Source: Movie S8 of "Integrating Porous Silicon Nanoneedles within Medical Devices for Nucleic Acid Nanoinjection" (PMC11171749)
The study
The authors develop a way to transfer arrays of porous silicon nanoneedles from rigid, opaque silicon wafers onto other materials, including the transparent silicone elastomer PDMS, and test how cells and tissues interact with the resulting devices. Transparent devices allow live light microscopy of the cells on them.

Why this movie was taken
It is the control without nanoneedles. Primary human dermal fibroblasts (hDFs) are cultured on a flat PDMS surface, for comparison with the same cell type on nanoneedles over PDMS. A single panel in bright field (greyscale, no fluorescent marker); a separate movie shows the control in fluorescence. The printed clock runs from 0 to 36 hours over 37 frames, so about one frame per hour. Scale bar 100 µm. Cell division, cell area, aspect ratio and speed were measured from this type of live imaging.

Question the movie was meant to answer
How do fibroblasts on a flat surface without nanoneedles behave over 36 hours, in their shape, area, movement and division?

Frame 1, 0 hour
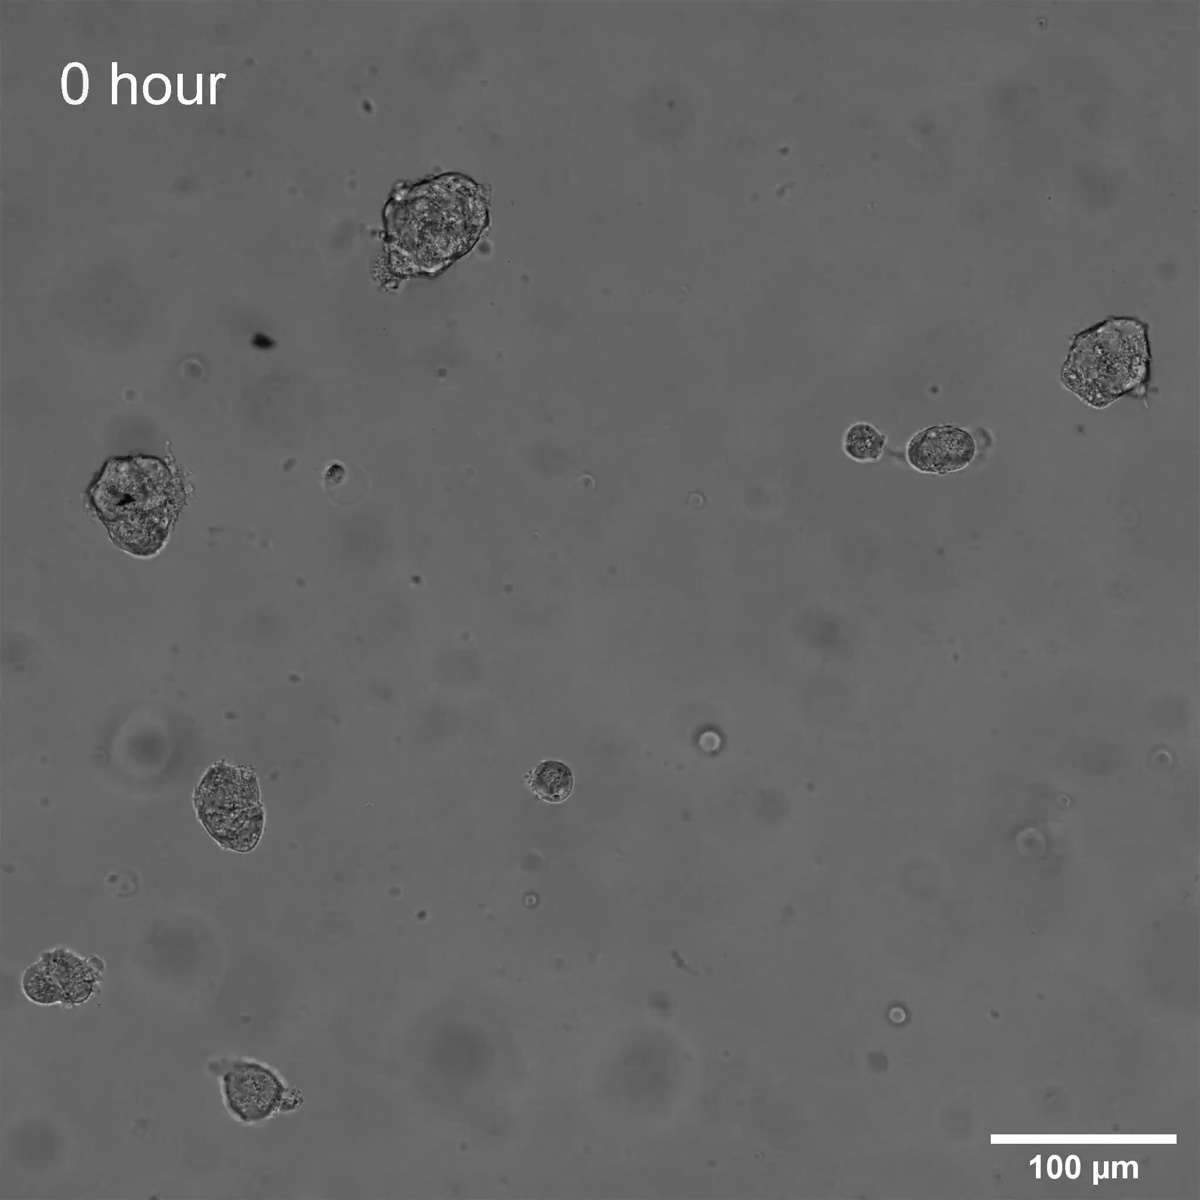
Human dermal fibroblasts are the matrix-building, migratory cells of the skin, and they depend on anchorage. Their integrins bind proteins such as fibronectin adsorbed on a surface and cluster into focal adhesions, which let actin polymerisation push out lamellipodia while myosin-driven stress fibres pull. On a surface that holds them well, fibroblasts normally flatten, elongate into spindles, crawl and, given growth factors and spreading, divide. Bare PDMS is hydrophobic and often supports adhesion poorly unless treated or protein-coated; the treatment here is not stated. This flat control asks how far the cells carry out that programme without nanoneedles, giving the baseline for area, aspect ratio, speed and division.

At the start the fibroblasts are compact and barely spread. The smallest are spheres about 20–25 µm across, while the largest bodies reach 50–60 µm and have lumpy, lobed interiors, so they are probably small aggregates in which cells hold to each other, although single large cells cannot be excluded. Ragged fringes and small blebs at several margins suggest an active cortex or early probing of the substrate, but no cell has a broad lamella or spindle shape. This fits recent seeding or weak adhesion, and one frame cannot separate them. The bodies are sparse, leaving ample free surface for spreading.

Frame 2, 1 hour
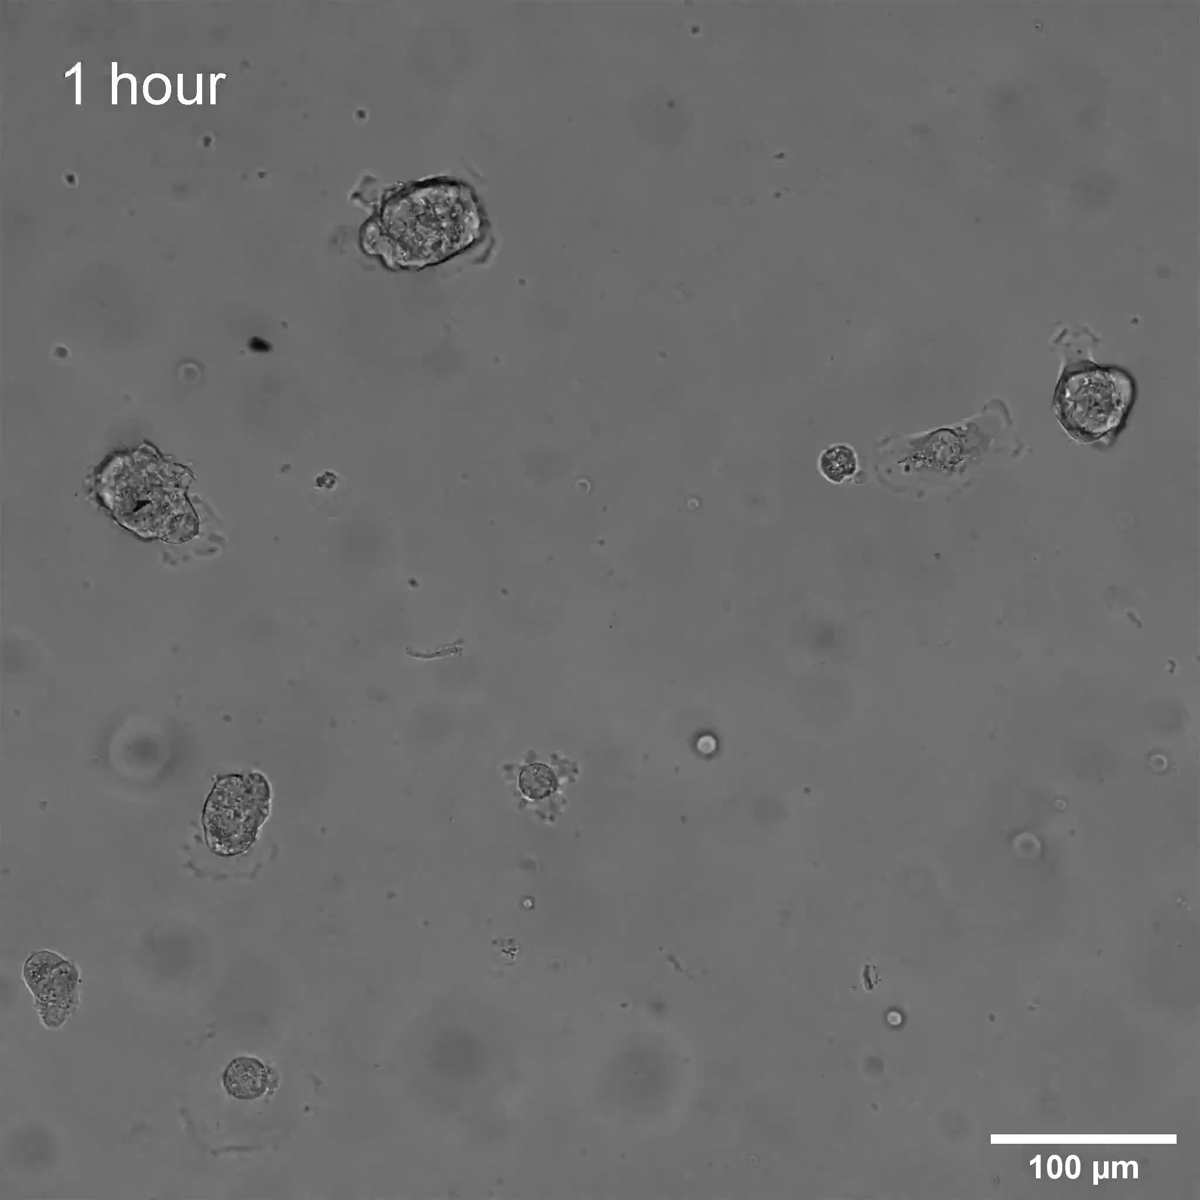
The fibroblasts have begun attaching and spreading, so the compact start now looks more like recent seeding than a surface unable to hold them. The oval cell beside the small sphere has gone furthest: within an hour it has flattened from about 37 to 75 µm long, thin enough to reveal its probable nucleus and surrounding granules, with broad lamellae at both ends. Integrin contacts are probably activating Rac, and Arp2/3-driven actin growth is pushing the margin out while membrane folded in the rounded cell unfolds.

Other cells are at earlier stages. One small cell wears a ragged skirt of protrusions, and the lowest has a faint arc-shaped margin well beyond its still-round body. The large bodies extend only local tongues or fringes and remain thick; if they are aggregates, cell–cell adhesion probably competes with spreading. The small sphere stays round, perhaps attaching late or unhealthy. No division is visible.

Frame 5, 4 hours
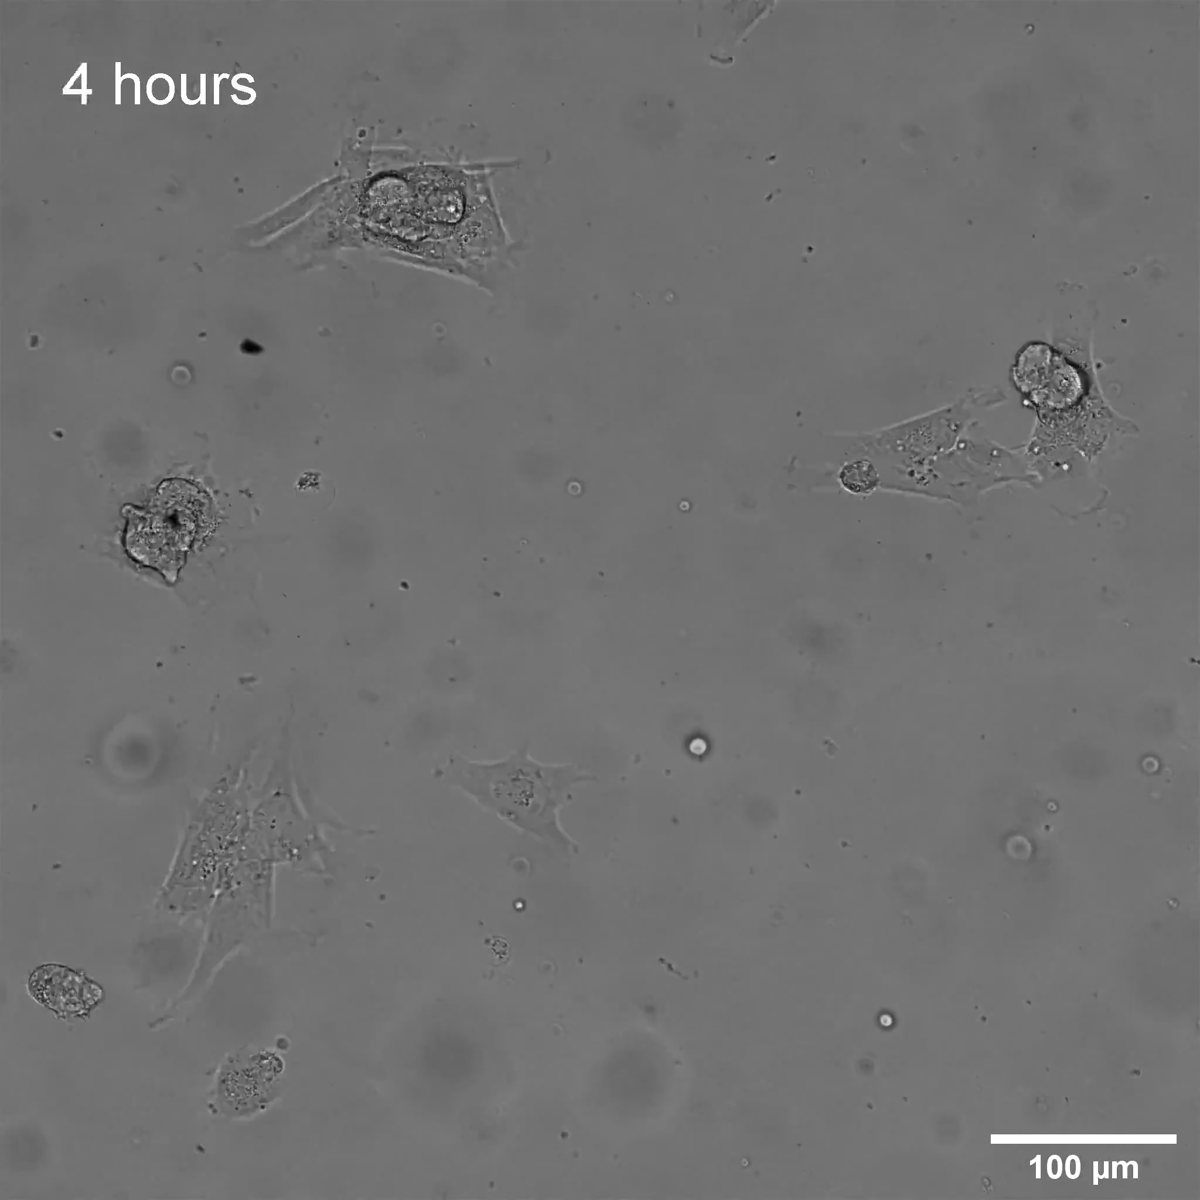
The fibroblasts are moving from attachment to contractile spreading, and the large bodies are behaving as the suspected aggregates. The one above the lowest cell flattened within an hour or two, from about 45 µm long to a patch nearly 190 µm tip to tip, with overlapping outlines of probably two or three cells. The uppermost aggregate grew lamellae, then long straight-edged processes, while rounded cores still sit on top. At the right, two rounded cells perch on a spreading one; their origin in a lobed body makes incomplete unpacking likelier than division.

The cell with the ragged skirt is now an 80 µm polygon whose edges curve inward between pointed corners. Such edges suggest adhesions anchored at the corners and actomyosin pulling between them, probably as RhoA-driven tension follows early Rac-driven protrusion.

Spreading is uneven: the particle-containing aggregate and the lower-left cell stay compact. The lowest cell lost its faint arc by 2 hours, so that early protrusion, if its own, was not stably anchored.

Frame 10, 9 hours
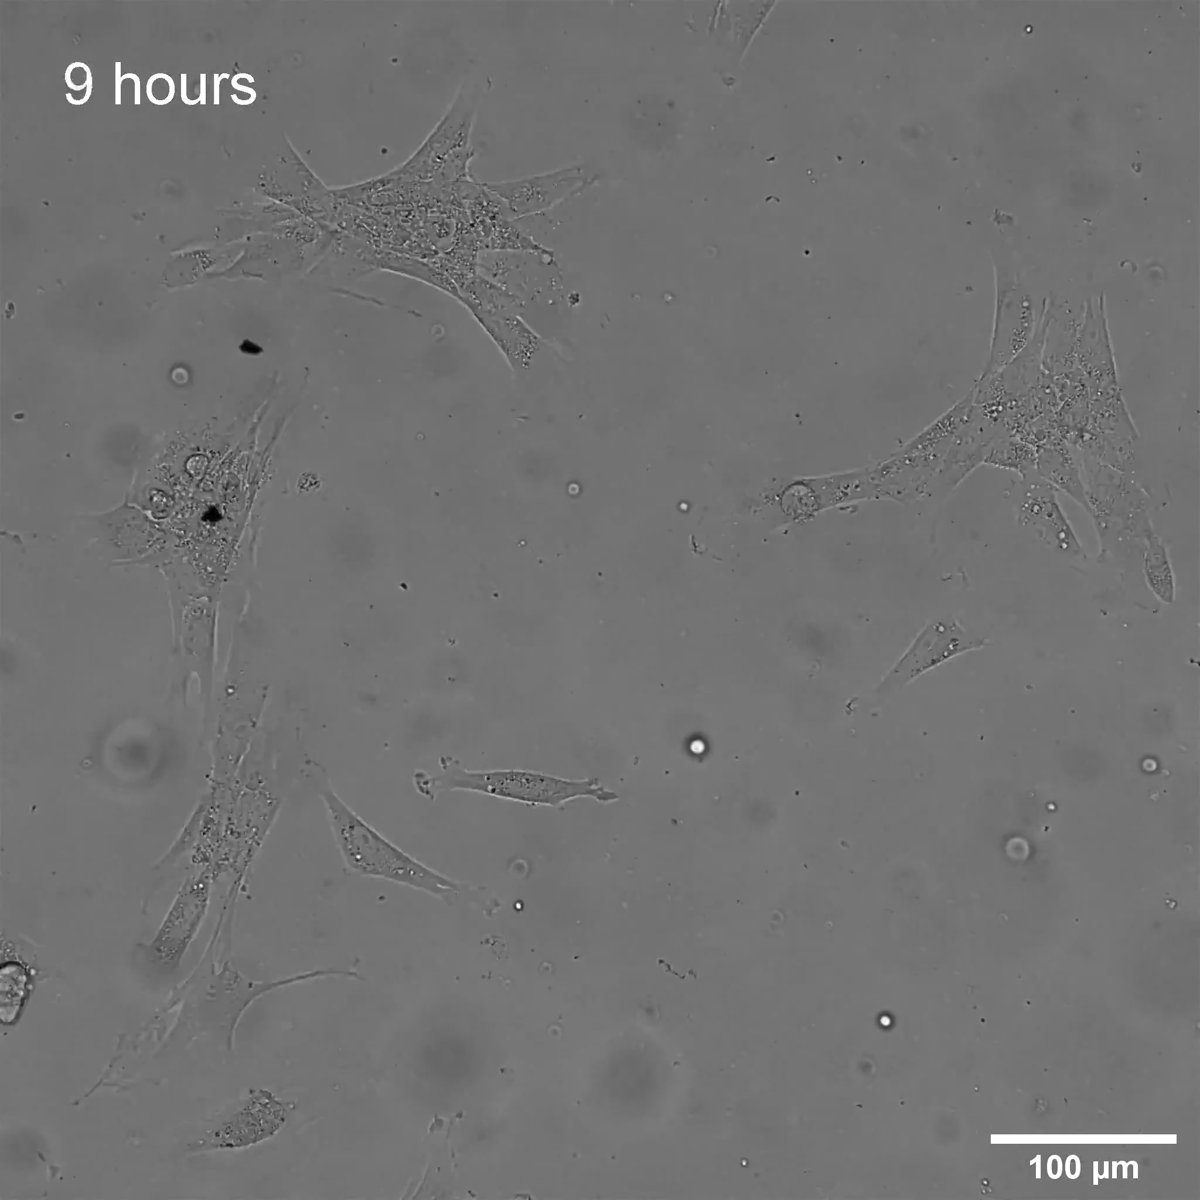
The aggregates are unpacking into spreading, migrating fibroblasts, as substrate adhesion and traction increasingly overcome cell–cell cohesion. Most of the uppermost aggregate's rounded cores sink into the sheet by about 7 hours, leaving a star of overlapping cells about 235 µm across. One round outline remains near its centre, where the paired fluorescence recording of this field shows a compact cell, so unpacking is incomplete. The perched pair at the right also flattens, supporting incomplete unpacking over division. The particle-containing aggregate lags, staying thick until 7 hours, then thinning around a few remaining rounded bodies. Cells point outward from each patch, probably because contact inhibition of locomotion suppresses protrusion toward neighbours.

Some cells now leave. One pulls out of the right-hand group at 7 hours, hangs by a thin thread at 8 and is free by 9, having crawled roughly 50–60 µm; another separates from the lower patch as a spindle. The former polygon elongates to about 110 by 20 µm but barely travels, with active tips at both ends that probably pull against each other.

The lower-left cell stays compact and slips toward the edge of the view, so it is probably poorly anchored. More separate cells are visible, but through dispersal; no division is evident at hourly sampling.

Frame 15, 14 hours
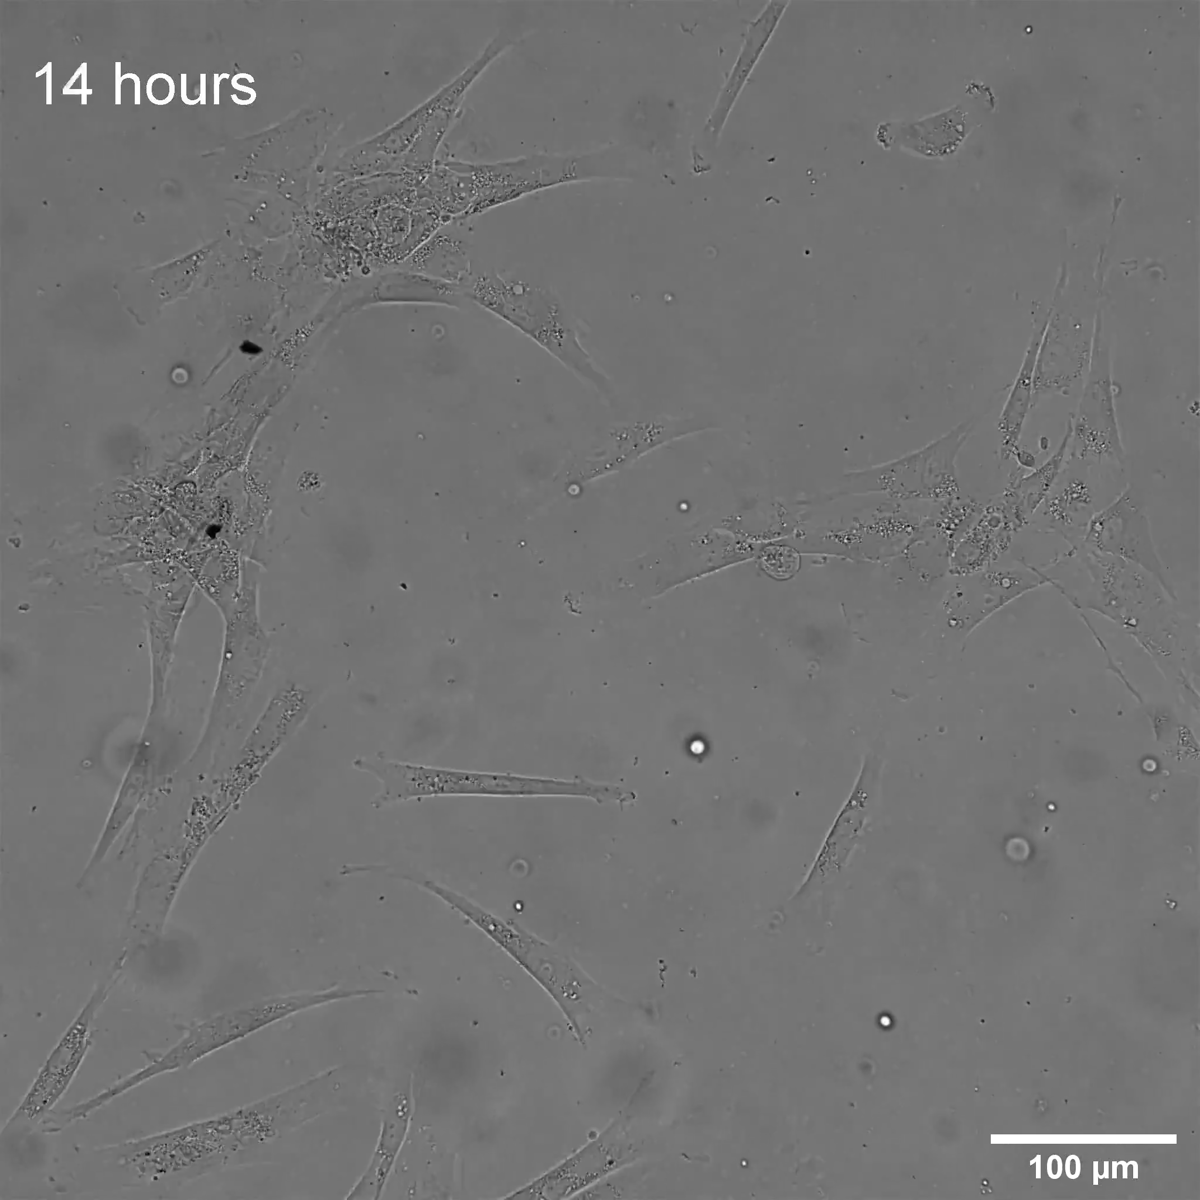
The fibroblasts have moved into sustained migration, with the aggregates thinning into overlapping, elongated cells as traction draws individuals outward. One cell frees itself from the uppermost patch by 11 hours and another from the right-hand group by 12; the first then travels about 55 µm in three hours.

The isolated cell below the right-hand group shows the crawling cycle: it stretches to at least 130 µm by 11–12 hours, then shortens to about 95 µm at 13. Its rear adhesions probably released under myosin tension after the front had anchored. The former polygon instead lengthens to about 150 µm, broad at one end and tapered at the other, but travels little, so polarity alone has not yielded net movement.

Dispersal is not one-way: cells from the uppermost and particle-containing patches meet around 11–12 hours and form a bridge with a smooth concave edge, suggesting shared tension. The lowest cell finally spreads, so it was a late starter. Rounded bodies persist for hours on two patches, too long for typical mitosis, and no daughter pair is clear.

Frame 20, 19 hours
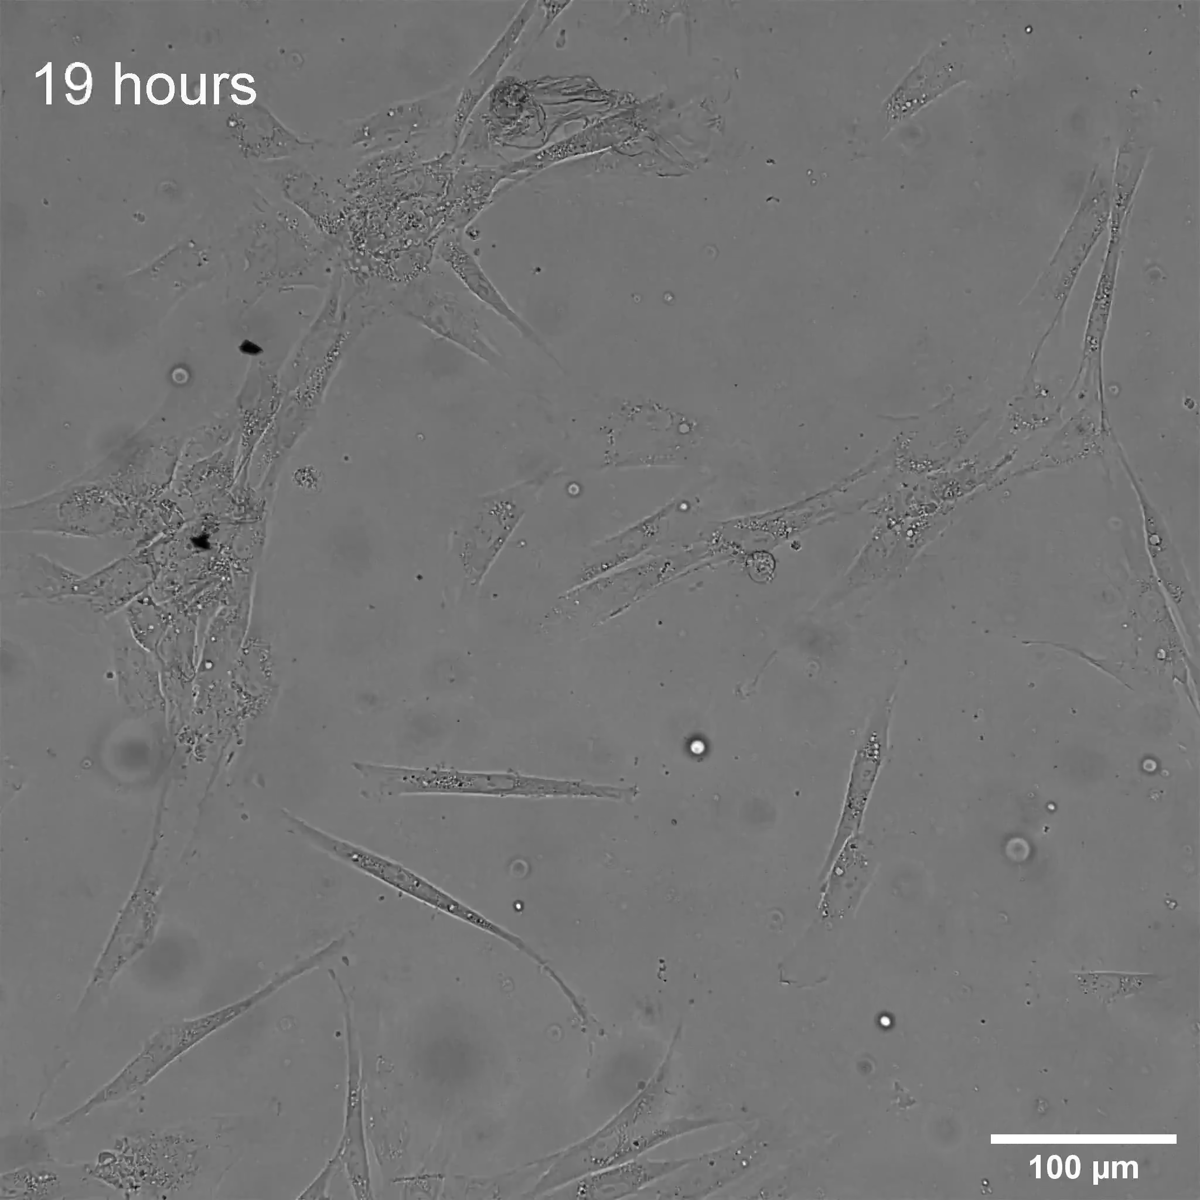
The fibroblasts are now resolving crowded patches into aligned strands and separate migrants, as sustained traction breaks cell contacts. A two-cell chain pulls out of the uppermost patch until 17 hours, thins to a thread at 18 and has parted by 19: the leader flattens as a free cell while its follower stays with the patch. As the leader nears an earlier emigrant, that cell withdraws its trailing end and moves on, roughly 80 µm over five hours, consistent with contact inhibition. The bridge between patches persists as parallel spindles, and the right-hand group narrows into end-to-end strands.

The spindle below the stationary former polygon shortens by 16 hours, then stretches to over 200 µm as its body extends and a thin tail lags, suggesting slow rear release.

A cell trailing a long process from the right-hand group joins the isolated cell, so that pair reflects recruitment rather than division; no clear division appears. Folded film reaching the uppermost patch at 15 hours crumples where a cell meets it, perhaps through cell pulling, though drift is possible.

